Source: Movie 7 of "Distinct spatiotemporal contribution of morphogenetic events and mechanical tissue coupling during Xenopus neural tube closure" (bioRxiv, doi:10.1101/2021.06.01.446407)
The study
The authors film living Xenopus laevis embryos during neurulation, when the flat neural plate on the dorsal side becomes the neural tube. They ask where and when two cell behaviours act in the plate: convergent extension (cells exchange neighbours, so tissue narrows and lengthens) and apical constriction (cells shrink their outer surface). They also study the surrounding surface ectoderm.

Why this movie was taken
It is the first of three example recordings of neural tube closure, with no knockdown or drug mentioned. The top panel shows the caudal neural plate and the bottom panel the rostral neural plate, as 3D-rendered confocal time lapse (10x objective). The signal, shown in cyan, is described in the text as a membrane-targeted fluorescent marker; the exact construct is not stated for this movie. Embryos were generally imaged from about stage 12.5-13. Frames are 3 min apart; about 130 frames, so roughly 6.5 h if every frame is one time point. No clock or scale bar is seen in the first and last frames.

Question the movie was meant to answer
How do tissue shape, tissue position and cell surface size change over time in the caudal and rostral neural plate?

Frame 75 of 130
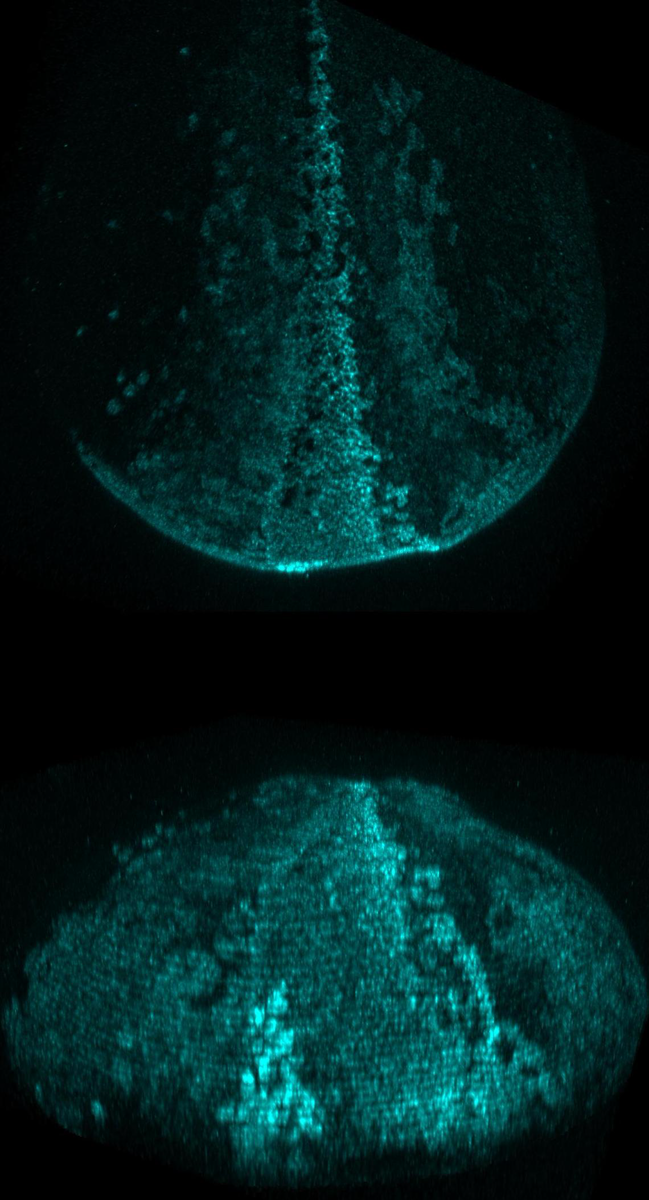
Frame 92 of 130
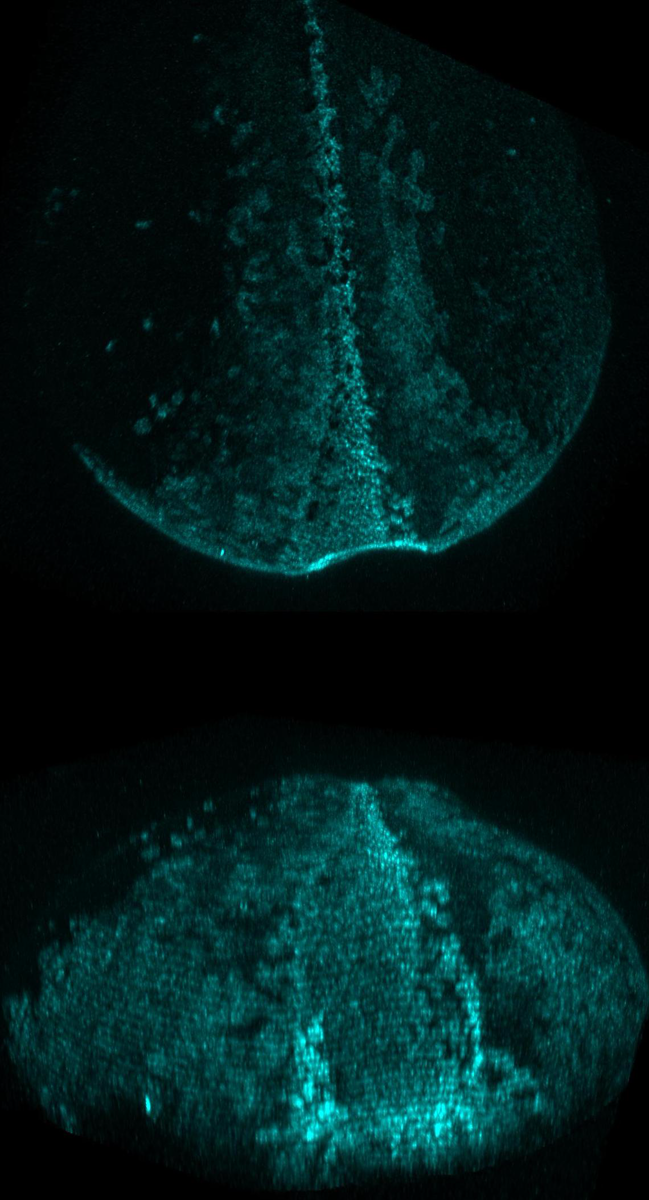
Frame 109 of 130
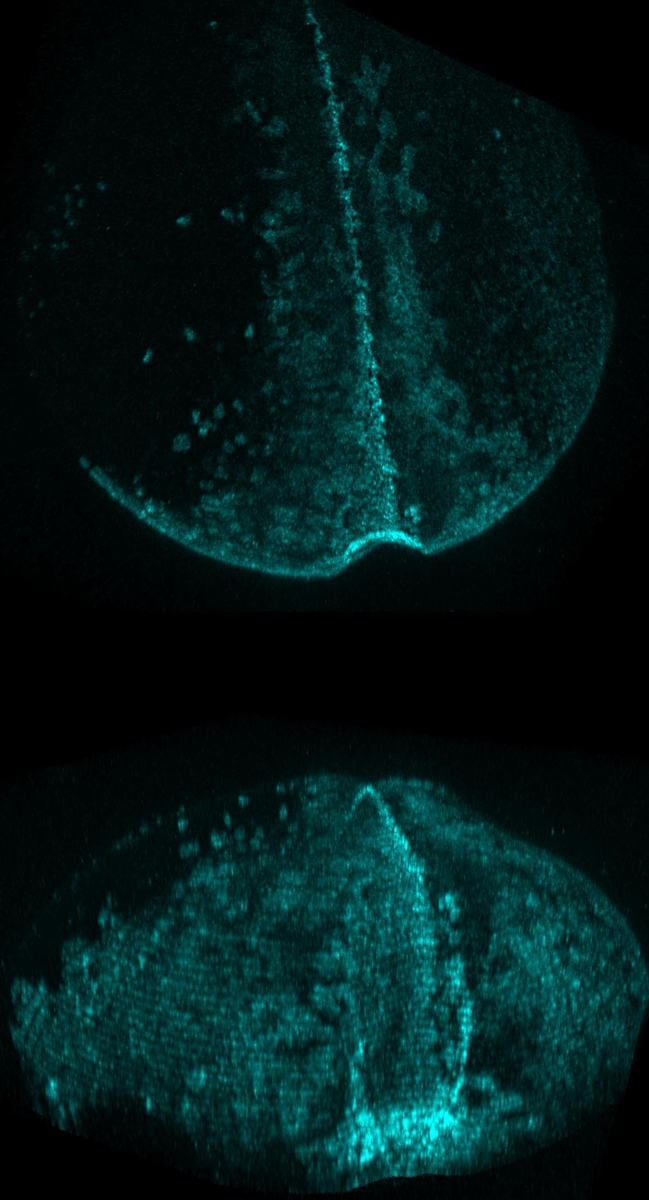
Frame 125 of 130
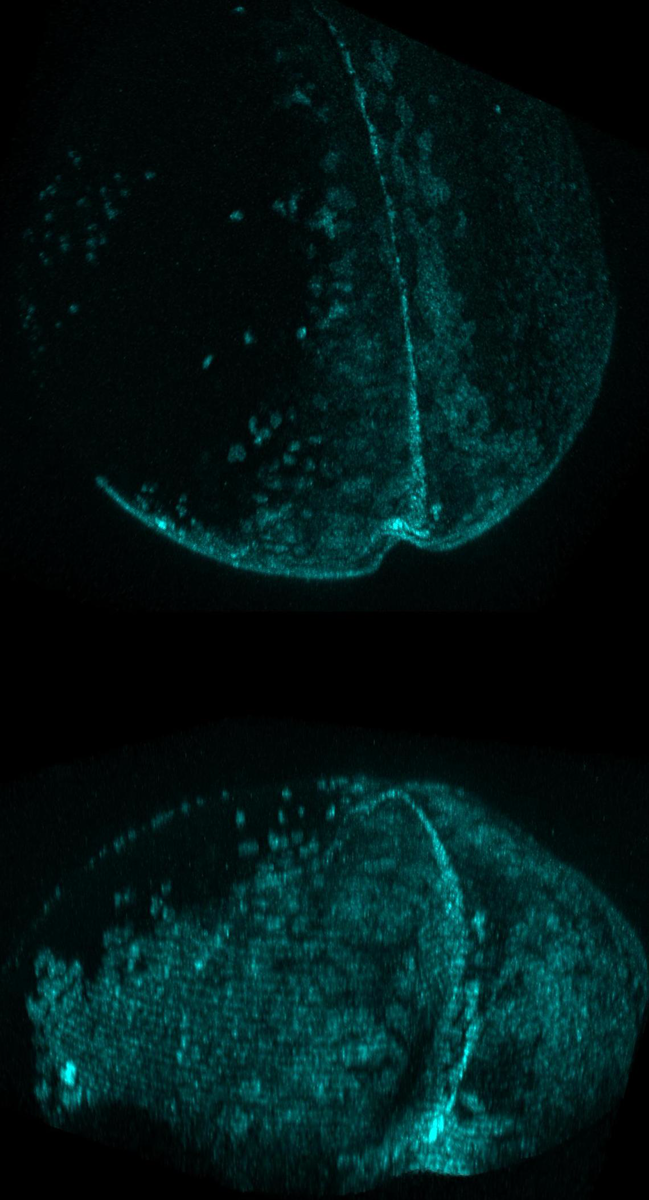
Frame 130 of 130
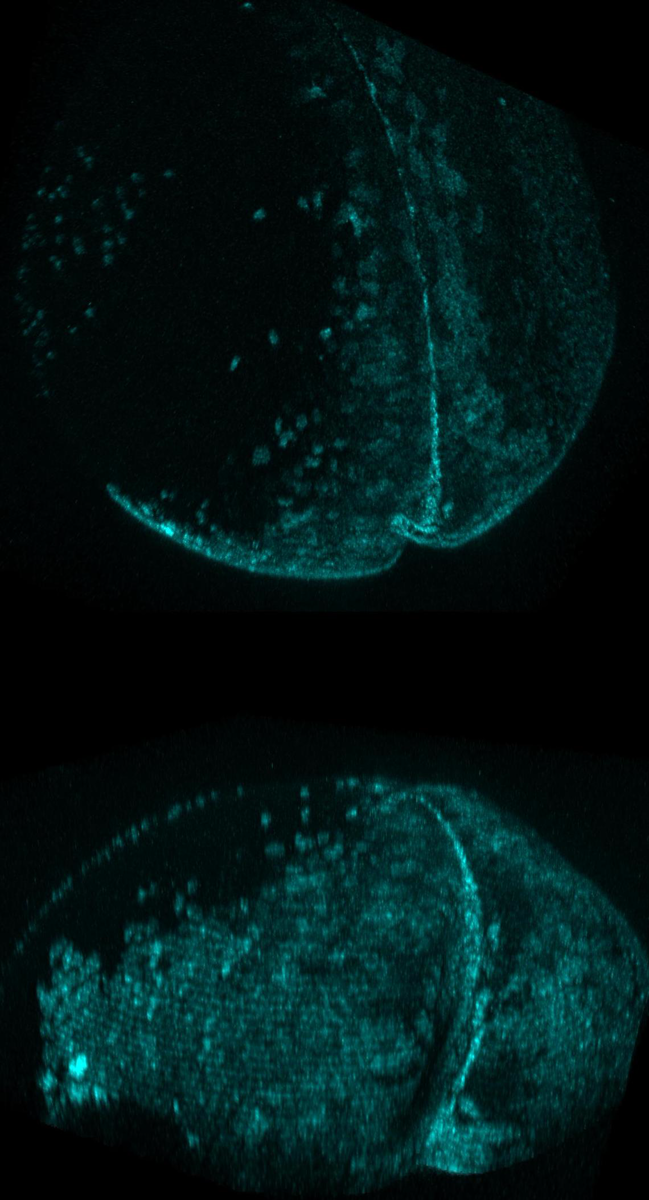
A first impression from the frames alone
Caudal and rostral closure speed up together, although the two regions narrowed differently before. Seen: the caudal strip narrows slowly while lengthening until about frame 75, and the rostral plate first slides headward at nearly constant width. After that, both narrow quickly with little or no lengthening, the caudal strip becoming a line and the rostral plate a slit. Known: Shroom3-dependent apical constriction can shrink and bend plate tissue, and convergent extension can narrow and lengthen it. Inference: the embryo may switch modes at one time across the axis. Alternatively, late bending may link the regions mechanically, so that one pulls the other along. Tissue rolling out of view inflates the apparent speed in both panels.

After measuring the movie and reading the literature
Head and trunk neural plate constrict almost together
As the frog neural tube closes, the trunk part narrows and lengthens while the head part slides forward, then tissue surface shrinks in both at roughly the same time; the authors already report this, and in this movie only the head part, not most of the trunk part, narrows faster late.

During Xenopus neurulation the trunk plate narrows and lengthens by cell intercalation; later, plate cells shrink their outer surfaces and the tissue folds. The first reader saw both regions speed up together after frame 75 of Movie 7, and proposed one switch along the axis or mechanical linkage.

What fails first: the joint speed-up of narrowing. I followed tissue patches by optical flow, starting after two image jumps. Comparing frames 75-100 with 45-75, narrowing accelerated in 8 of 8 rostral rows but only 2 of 8 caudal rows, both next to the rostral plate. The other caudal rows narrowed at a nearly steady speed. Nor was rostral width constant beforehand: it had lost 16-25% by frame 75. A steady speed removing a shrinking width probably makes the caudal strip look faster (inference).

What holds: the caudal plate narrows while lengthening, the rostral plate slides headward, and both end as a line or slit. Caudal lengthening slowed after frame 75 in 5 of 8 rows.

Movies 8 and 9 show both regions in one view, so I corrected patch area for embryo curvature. Among rows facing the viewer well enough, area loss steepened in 5 of 5 and 7 of 7. Median break times spread over 30 and 36 minutes along the axis, with no consistent head-to-tail order across the two embryos. Single breaks shift a good deal with fit window, in Movie 9 anywhere from frame 15 to 43, so near-joint onset is supported and exact synchrony is not shown. In one Shroom3 morphant, three well-viewed mid/caudal rows lacked the strong late drop; its rostral rows turned out of view and cannot be judged.

The preprint states this result: anterior constriction starts simultaneously with posterior. Figure 4A is this movie, and the paper plots cell areas. Its Figure 4G has caudal width falling faster during constriction, and Figure 5D has the surrounding skin moving faster; neither matches my near-steady caudal speeds, and I cannot reconcile them without cell-level data. The published version says constriction begins synchronously across the plate. An X. tropicalis study instead reports gradual anterior and late, rapid posterior constriction.

One mismatch remains: the published text says the anterior plate first moves without deformation, while I see early rostral narrowing. Projection may explain part. Whether one region triggers constriction in the other is untested.

Verdict: the sequence is real, the speed-up is mis-described, and the conclusion is the paper's own.

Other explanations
1) Mechanical linkage, one region pulling the other into constriction. For: rostral translation needs caudal coupling (wound and explant tests in the published paper; Vangl2 morphants). Against: that concerns translation, not onset. Untested here; about 0.15.
2) Rolling out of view. For: it damages edge rows (Movie 9 row 120 even reverses slope; Movie 8 rows 60 and 360; Movie 10 rostral rows) and Movie 7's rostral panel is uncorrected. Against: 12 of 12 better-facing rows steepen after correction. Inflates rates, about 0.1 as the whole cause of the area drop.
3) Arithmetic of a shrinking width. For: caudal absolute rate does not rise in 6 of 8 Movie 7 rows and 6 of 6 rows in Movies 8-9, while fractional rate rises. Likely the main reason the caudal strip looks faster, about 0.7.
4) Gradual anterior and late posterior constriction, as in X. tropicalis. For: gradual rostral ramp in Movie 7. Against: no later caudal break in Movies 8-9. Loose timing cannot exclude it; about 0.3.
5) Jumps or fading. Jumps precede tracking; fading is gradual and flow used locally normalised frames. Under 0.05.

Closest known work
PMC9340557 (opened): published version of this study, the nearest. Same: biphasic closure, AC 'initiated synchronously across the entire NP', with anterior and posterior cell areas and Shroom3 closure rates. Differs: says the anterior plate moves 'without any deformation', while Movie 7 shows 16-25% projected rostral narrowing by f75.
PMC9010020 (opened): X. tropicalis segmentation. Same: both regions constrict. Differs: anterior gradual, posterior very late and rapid.
Left as new: nothing firm; only the caution that the early rostral plate may not be undeformed.
PMC9868421, PMC10733383, PMC5106510: abstract openings only.

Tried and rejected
Strip FWHM: noisy, mosaic label hides trends. Caudal flow after about f105: tracked width plateaus at 0.3 while the strip visibly becomes a line. Edge rows (z/R below 0.4) dropped for timing, including the caudal Movie 9 patch and the rostral Movie 8 patch of a check that my first version leaned on. Rostral lengths in Movie 7 disagree between patches (1.46, 0.84, 1.20 at f75), foreshortening. The morphant's rostral area drop is at the limb and counts neither way. No single cells or neighbour exchanges were measured.

